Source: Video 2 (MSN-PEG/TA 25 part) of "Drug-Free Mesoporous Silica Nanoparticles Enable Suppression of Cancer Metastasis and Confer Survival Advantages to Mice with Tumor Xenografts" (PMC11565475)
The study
The authors make mesoporous silica nanoparticles about 25 nm across, carrying no drug and coated with PEG and a quaternary amine (MSN-PEG/TA 25), and test their effects on cultured cancer and endothelial cells and on tumours in mice.

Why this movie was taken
To follow individual mouse mammary cancer cells (4T1) treated with the particles; a separate movie shows the control. Cells were plated sparsely, incubated with 200 µg/mL MSN-PEG/TA 25 for 24 h, then filmed on a HoloMonitor M4 holographic phase microscope (x20) in an incubator. There is no fluorescent marker: the single panel is a tilted 3D view, and colour follows the printed scale from -0.1 µm (black/dark red) through yellow to 12 µm (white), presumably optical height. One image every 15 min; the printed clock spans about 23.75 h over 96 frames. Printed field 567 x 567 µm; scale bar 100 µm, but perspective makes near cells look larger.

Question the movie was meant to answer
How do individual treated cells behave and move over about a day?

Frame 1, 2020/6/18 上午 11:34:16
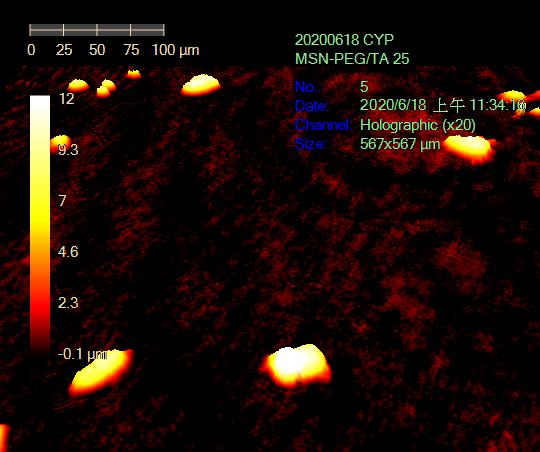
These are 4T1 mouse mammary carcinoma cells, a highly metastatic line, plated sparsely enough that each can crawl and divide with few neighbours. A crawling cell pushes its edge out by actin polymerisation, grips the substrate through integrin adhesions and pulls up its rear with myosin contraction. Contrast comes from phase delay, so apparent height combines thickness with refractive index, and thus dry mass. A cell that rounds up or concentrates its contents looks tall, and one that spreads looks low.

After 24 h with drug-free, cationic PEG-coated silica, the cells may hold particles, but how many is unknown: in glioma cells, uptake of closely related 25 nm PEG/quaternary-amine silica ranged from about 10% to about 80% with surface charge and dose [PMC12100600]. Particles of 25 nm cannot be resolved here. The movie tests whether treated cells still adhere, move and divide. This is already a treated state, so any effect needs the separate control.

Most cells are attached, mass-rich domes with thin margins. One is stretched along a single axis, suggesting polarity, though not yet movement. In the close-up, two lobes touch: one reaches the top of the 12 µm scale, and the other is lower with a sloping edge. They are probably two adjoining cells, the taller one rounded for mitosis, recently divided or poorly spread; one frame cannot decide. Among several small compact bodies farther away, two of similar size touch, as newly divided sisters would; the others could be rounded cells or fragments.

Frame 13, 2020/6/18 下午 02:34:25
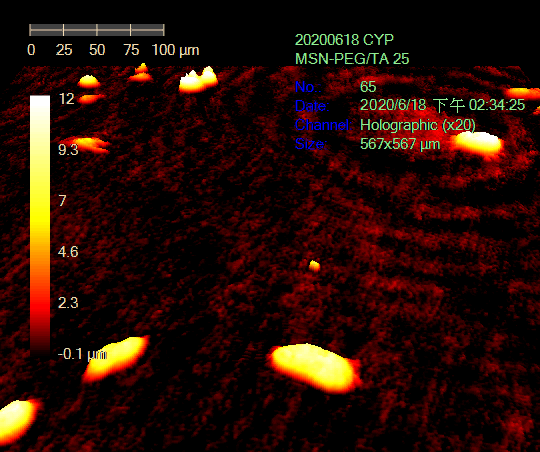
The foreground pair spreads and flattens over these three hours: its taller lobe sinks below the top of the scale while the cleft fades, leaving one long, lower body with thin margins on a footprint about 1.4 times larger. Mass is probably redistributing as new adhesions pull the cells flat. This fits daughters re-spreading after mitosis and staying in contact, but a single cell reshaping, or failed cytokinesis, would look similar.

Farther away, the two small touching bodies behave most like sisters finishing a division. They flatten by 12:19 and move apart while still joined by a thinning strand, which is last seen at 13:19; by 13:34 they are two separate low cells. Known sparse 4T1 cells also draw out thin tethers when they pull away from neighbours [PMC5862898], so the strand could be a tether rather than a midbody bridge, and the mother's rounding came before filming.

A nearby dome rises into sharp peaks from about 12:34, splits between one and two from frame to frame, and shows two clear peaks at 14:19. Two touching cells, a division, or phase errors in a tall cell could all do this. The cell near the date stamp also compacts. The elongated cell keeps its axis, and the isolated compact cell spreads low and ragged, making it less likely to be a fragment.

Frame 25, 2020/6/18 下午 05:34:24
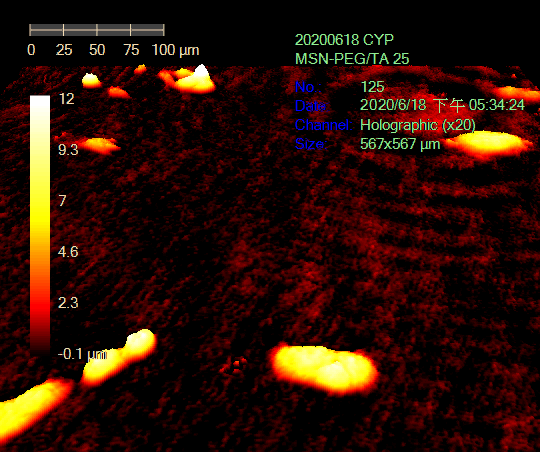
The treated cells are still remodelling their adhesions and cortex. The cell near the date stamp stays tall and compact until about 15:34, then lowers and lengthens into a spindle with thin, tapered ends by 17:34. Cortical contraction probably eased as new protrusions gripped the substrate. No two daughters are visible, so its rounding need not have been mitotic.

The elongated cell narrows in the middle from about 16:04, and its far end swells into a taller lobe. This gradual waist, without prior rounding, suggests shifting nucleus and cytoplasm more than cytokinesis, though a second cell is possible. Its neighbour at the field edge extends toward it along the same axis.

The foreground body keeps spreading and reveals its parts: two mounds return by 15:34, and by 17:34 three mounds are divided by shallow seams. Its summed phase signal also rises by about a quarter. Three adjoining cells fit better than one cell or a pair, although nuclei within fewer cells would also make mounds.

The distant twin peaks become one, so that dome was not shown to divide. Nearby, one of the two recently separated cells moves away from a tall, almost stationary neighbour, so stage drift cannot explain it: it is probably crawling.

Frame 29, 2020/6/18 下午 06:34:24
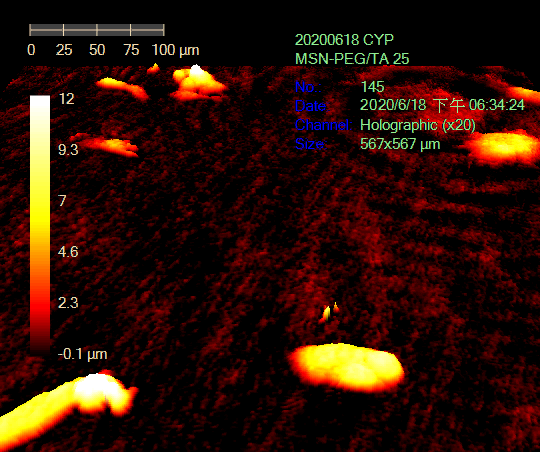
The elongated cell joins its neighbour at the field edge, then pulls its free end back. The gap between them is closed by a thin bridge at 17:49 and by a thick, continuous band at 18:04, although height alone cannot show whether their membranes fused. By 18:19 the far end has shortened sharply toward the contact and risen past the top of the scale. Its adhesions probably let go, allowing myosin tension to gather the stretched contents into a shorter, thicker body. The foreground body shifts the opposite way, so stage drift cannot explain this recoil. By 18:34 the blunt end is lobed with low projections, perhaps new protrusions or blebs. Contact may have triggered the release, but spontaneous detachment or early mitotic rounding remains possible.

The foreground body now looks like a small colony: three broad mounds meet along Y-shaped seams with a pit where they join, clearest at 18:19, as three cells sharing borders would.

The far compact cell flattens and lengthens until it is indistinguishable from the low cell beside it, so their separation was temporary. The cell near the date stamp broadens from its spindle shape and frays at the edges, consistent with new protrusions.

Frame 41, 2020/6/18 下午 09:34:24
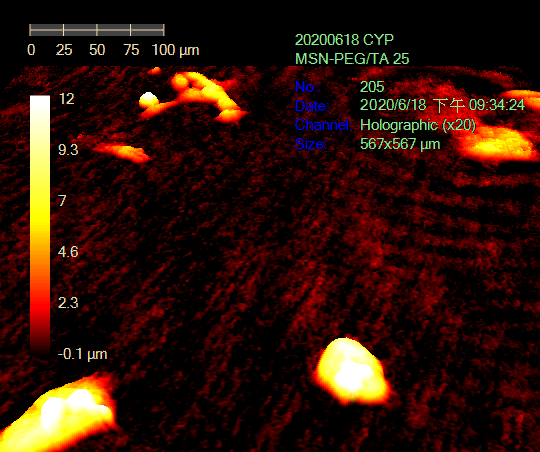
The foreground colony contracts, rounds up, then begins to re-spread. Its smooth body breaks into at least three lobes by 19:04 and gathers into a tall, compact mass on little more than half its footprint by 20:04, so adhesions probably loosened while cortical tension rose. By 21:34 its margins are broader and mass stays concentrated centrally, as expected if grip is returning. Its summed phase signal is then slightly higher than before the contraction, so nothing substantial was shed, which argues against death. Mitotic rounding of one or more members would fit, but overlapping lobes hide any pair of daughters, and shared contraction without division is possible.

At the field edge, the recoiled end becomes tall and lobed, with two stacked lobes at 19:19, then settles into a broader body by about 20:49. Rounding and re-spreading within some two and a half hours is compatible with mitosis, although the phase image breaks up in these tall lobes and cannot prove it.

In the far group, one cell's leading end forks and then bridges to the lengthening clump by 21:34. A tall sphere appears beside it after 21:04: a rounded cell, or one drifting in. A tiny body near the foreground colony travels steadily out of view while its neighbours stay put, probably a loose fragment or debris.

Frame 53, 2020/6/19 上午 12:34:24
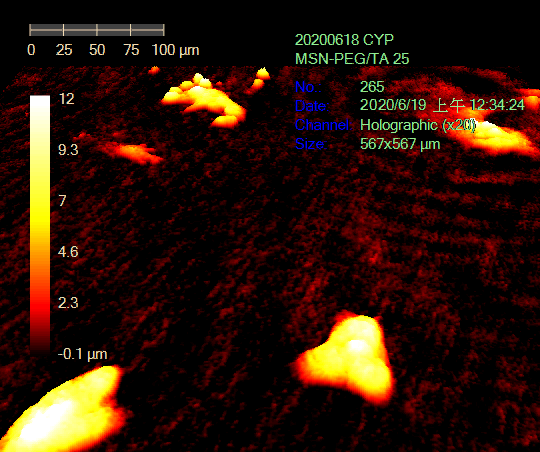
A cell in the far group divides, the clearest division so far. The flat cell at the tip of the group rounds into a single tall dome by 23:34, is replaced by two equal, smaller domes side by side at 00:04, and these sink together into a low body by 00:34. Rounding, splitting into matched halves within 15 minutes and re-flattening is the sequence expected of mitosis and cytokinesis, and a bleb or fragmentation would rarely give equal halves that spread again. Near the date stamp, a tall dome at 22:19 likewise becomes smaller mounds by 22:34 that then subside, a possible second division.

The foreground colony regains its grip and spreads under tension. Its central peak shrinks as it becomes a broad triangle, then the sides bow inward between the corners, probably because adhesions concentrate at the corners while actomyosin pulls the free edges inward. By 00:34 three lobes show, with a cleft between two of them, as adjoining cells would.

The far group's long arm draws back by 23:34 into a rounded lobe. An extension on its other side gives way to a separate compact body, probably a cell leaving. The isolated cell stays low and ragged, so rounding is not uniform. At the field edge, a tall knob appears at 22:34 and merges into a tapering end by 00:04: a rounded cell, a bleb or a retracting protrusion.

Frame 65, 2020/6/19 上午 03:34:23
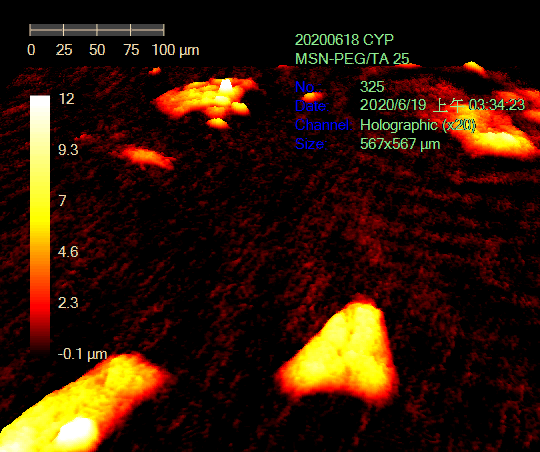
The two foreground colonies are spreading and flattening, and their edges approach each other without touching. The triangular colony loses its central peak by about 02:04 and advances at all three corners, which rules out simple drift. Its base stays arched inward, as expected if corner adhesions hold against actomyosin tension. As it thins, pits and faint seams appear between several mounds from about 02:04, the pattern of a cohesive sheet of at least three or four cells rather than one.

The joined cells at the field edge fill in their forked end, then push out a broad, thin-margined front, fastest after 02:04. Actin-driven protrusion with new adhesions is likely. A sharply bounded tall mass appears there between 03:19 and 03:34: perhaps one cell rounding up, possibly for mitosis.

In the far group, a tall mass rises at the margin by 01:04, becomes two-lobed by 01:34 and is two separate domes by 02:19, so another division is likely, though two cells rounding together would look similar. A low sheet spreads beside them while one tall peak persists. The separate compact body moves farther away after 01:34 and flattens, supporting a cell leaving the group.

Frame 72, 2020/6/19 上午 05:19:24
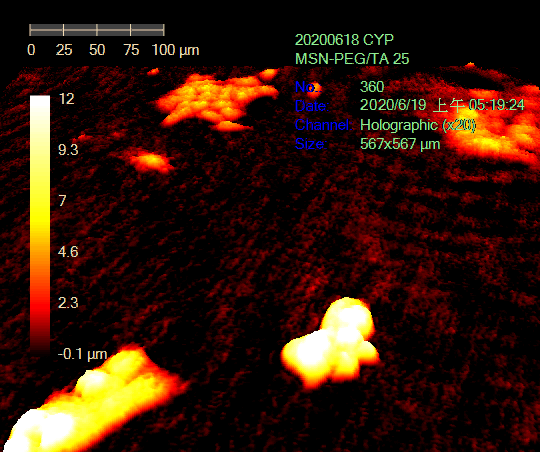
The foreground colony loses its grip again and collapses inward, undoing hours of spreading. Height first builds at the far corner around 04:04. A second peak and a cleft appear by 04:49, then the corners retract quickly, leaving at least five tall lobes by 05:04 and a smaller, mostly saturated mass by 05:19. Adhesions have probably released under rising cortical tension. So many lobes, following the three seen at 18:19, suggest that the colony has gained cells, although blebs could add lobes. Whether they are rounding for mitosis or contracting together is hidden by overlap; early death remains possible.

At the field edge, cells probably divide twice. The tall mass of 03:34 is two smaller domes at 03:49 and has sunk by 04:04. On the far side of the same body a new dome stands at 04:19, is two domes at 04:34, and sinks more slowly. Each follows the round, split and flatten sequence of the far group's earlier division. The rear thickens while the thin front persists.

The far group's tall peak is gone by 04:34 and its lobes merge into a broad, low sheet tiled by many small mounds, which favours re-spreading cells over dying fragments. The cells near the date stamp also flatten, so rounding comes cell by cell rather than across the field at once.

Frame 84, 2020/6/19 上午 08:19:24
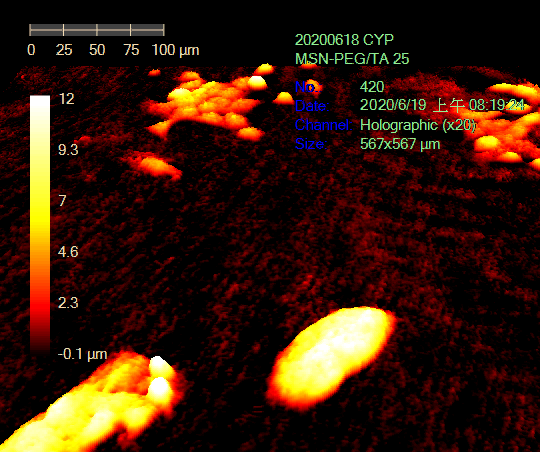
The foreground colony re-spreads, weakening my early-death reading. Its lobes and side knob are drawn in between 05:49 and 06:49, then it becomes a smooth, lower and broader oval by 08:19. Cortical tension probably eased as adhesions re-formed, and the cells' borders vanish in the height map, as they can when cells pack tightly together. Its summed phase signal has risen by about a third since 05:19. Saturation of the tall lobes hid part of it at first, but the total now clearly exceeds that of the flat triangle at 03:34, so the colony has been growing.

At the field edge, cells continue to divide. A dome at 05:49 is two domes at 06:04. The thin front advances until about 07:19, then breaks into several rounded bodies: a sphere stands at the tip at 07:49 and two matched domes take its place by 08:04, still side by side at 08:19. Rounding of front cells for division would explain why the advance halts and draws back, though some of the other lobes may be blebs.

The sheet near the date stamp also forms tall domes and gaps after 07:19, one of them two-humped at 08:04, and the far group gains compact bodies around a deeply arched edge. Rounding is therefore frequent across the field while the isolated low cell stays spread. Without the control, this cannot be assigned to the particles.

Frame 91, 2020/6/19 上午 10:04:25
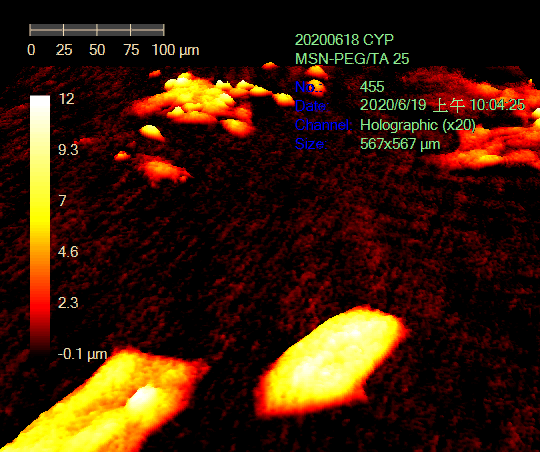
Cells divide within both the far group and the sheet near the date stamp. In the far group, one cell stands up as a tall dome at 09:04, is two equal domes at 09:19, and these begin to sink by 09:34. Near the date stamp, a dome of 08:19 becomes two-humped at 08:34 and two low bodies at 08:49. Both repeat the round, split and flatten sequence of mitosis and cytokinesis, and the sheet there then re-flattens around a gap.

The foreground colony regains its grip. It stays a smooth, thick oval until about 09:04, then grows pointed corners, becoming angular by 10:04. New adhesions probably anchor local protrusions at these corners. The height map shows no furrow in it.

The joined cells at the field edge draw one of the two knobs down by 09:34, leaving a single mound. A low hollow behind it narrows to a seam as the front broadens into a thin-margined corner. This fits daughters settling back into a sheet and closing a gap between cells, and argues against dying fragments.

The cell at the tip of the far group's arched edge, flat until 09:34, lets go of the group and rounds into a separate compact body by 10:04. It is a whole cell leaving rather than a fragment. Another small body appears beside the isolated cell, which stays spread.

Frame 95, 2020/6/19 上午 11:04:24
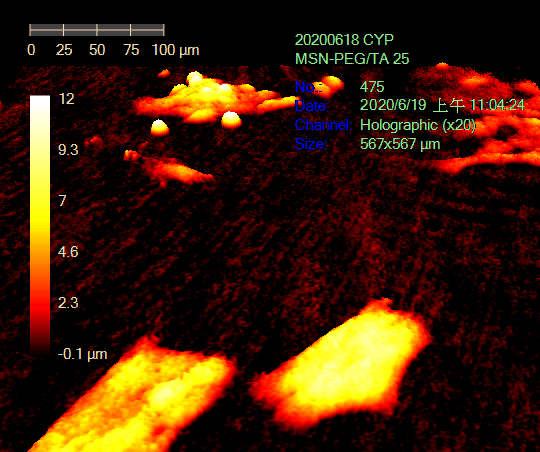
The two foreground colonies continue to spread, and their facing margins have nearly met. The nearer one's central height falls while its corners lengthen, and the sides between them bow inward, the pattern of corner adhesions resisting actomyosin tension. After 10:34 a thin, irregular skirt pushes toward the field-edge colony, probably an actin-driven lamella. The field shifts slightly the other way as a whole, so drift cannot explain this advance. No contact is visible. In the field-edge colony, the tall mound sinks and the far corner sharpens, further evidence for recovery rather than death.

In the far group, the cell that left the arched edge becomes a tall dome by 10:34 and stays single. A flat cell at the margin, still spread at 10:49, rounds just as sharply by 11:04. Mitotic rounding is the likely reading, because cells here that rounded this way have split and re-spread, but loss of adhesion or early death would look the same at this stage.

The isolated cell thins into a spindle, probably becoming polarised, and the sheet near the date stamp now encloses a small gap.

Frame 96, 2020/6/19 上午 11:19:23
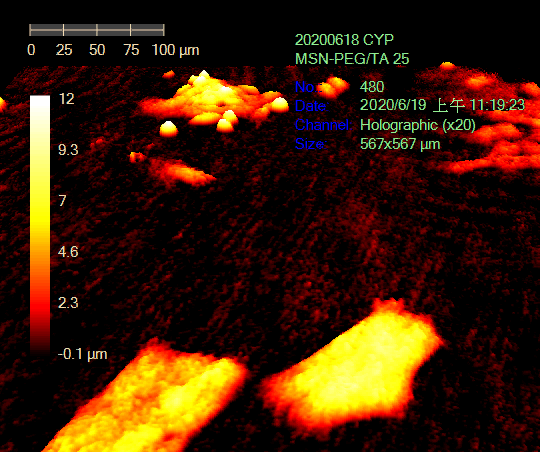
The two foreground colonies keep spreading but make no contact. Both move the same way by a similar amount, as do most cells in the field, so this shift is mostly stage drift and the gap between them barely changes. The nearer colony's far corner broadens from one thin tip into a ragged, two-pointed margin, probably new actin-driven protrusion, while the side beside it bows further inward under tension.

In the far group, the cell that rounded at the margin by 11:04 is replaced by two smaller adjoining domes. Flat at 10:49, round at 11:04 and double at 11:19, it probably divided, as others here did; the daughters' re-spreading is not yet seen. The outlying dome stays rounded, and the group's extended arm gives way to another tall dome, probably by retraction.

Over the day, these treated cells remained capable of gripping, rounding, dividing and re-spreading, and the foreground colony's summed phase signal grew about fourfold from 14:34 on the first day. Some of that may come from perspective, but most must be new cell mass. Whether the particles changed how often cells divided or moved requires the control.

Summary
An adherent 4T1 cell changes shape by balancing actin-driven protrusion and integrin adhesion against actomyosin contraction. Molecular roles here are inferred, because the movie shows only optical height. These treated cells shifted that balance repeatedly, and they also divided and grew. The foreground body began as two lobes, showed three mounds with seams by 18:19 and at least five lobes at 05:04, so it is a small colony. It rounded by 20:04, spread into a triangle by 03:34, collapsed by 05:19, became a smooth oval by 08:19 and a broad, cornered sheet by 11:19. The elongated cell joined its field-edge neighbour at about 18:04 and recoiled by 18:19; the resulting colony advanced a thin front after 02:04, broke into rounded cells around 07:49 and recovered by 11:04. Single cells repeatedly rounded, became two equal domes within one 15-minute step and usually flattened again: in the far group at 00:04, 09:19 and 11:19, and at the field edge at 03:49, 04:34, 06:04 and 08:04. These are most likely divisions. The isolated cell stayed low, neither rounded nor split after its early spreading, and ended as a spindle.

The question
The movie answers it partly. Treated cells still adhere, polarise, protrude, divide and re-spread for a day. Much of the activity is colonies growing and changing shape with modest net travel; the isolated cell shifted roughly two of its own lengths across the field, more than the foreground colony, so it probably crawls. Stage drift is shared, identities are lost when bodies touch, and perspective distorts distance, so speeds are unreliable. No death is demonstrated. The control movie shows the same repertoire, including domes that split and re-flatten, so rounding itself is not a sign of the particles. Its near colonies looked lower (median about 3.7 against 6 µm) and finally covered about half of the near view, against about a quarter here, but it also began with about twice the cover. One field each, with cells entering from outside, cannot separate a treatment effect from starting density; that needs drift-corrected tracks from several fields.

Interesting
1. The foreground colony contracts as a whole twice, by 20:04 and 05:19, about nine hours apart, and gains lobes between. Sister cells may be dividing nearly in step, or the colony may contract without dividing. Overlap and saturation hide the daughters. Nuclear and myosin reporters would distinguish these.

2. That colony's summed phase signal rises about fourfold between 14:34 and 11:19, when it is spread and unsaturated, while the isolated cell's rises about 1.5-fold. Proliferation explains this best; perspective makes the factors approximate. Dry mass from the original phase images, with a DNA label, would give true growth rates.

3. The elongated cell recoils within 15 minutes of its neighbour's bridge thickening at 18:04. Contact could trigger adhesion release, resembling contact inhibition of locomotion, but mitotic rounding or coincidence is as likely. Known sparse 4T1 cells tend instead to stay linked in loose, E-cadherin-dependent clusters [PMC5862898], and here the two remain joined. Many collisions could be scored against isolated cells, with labelled adhesions and Rho or myosin inhibition.

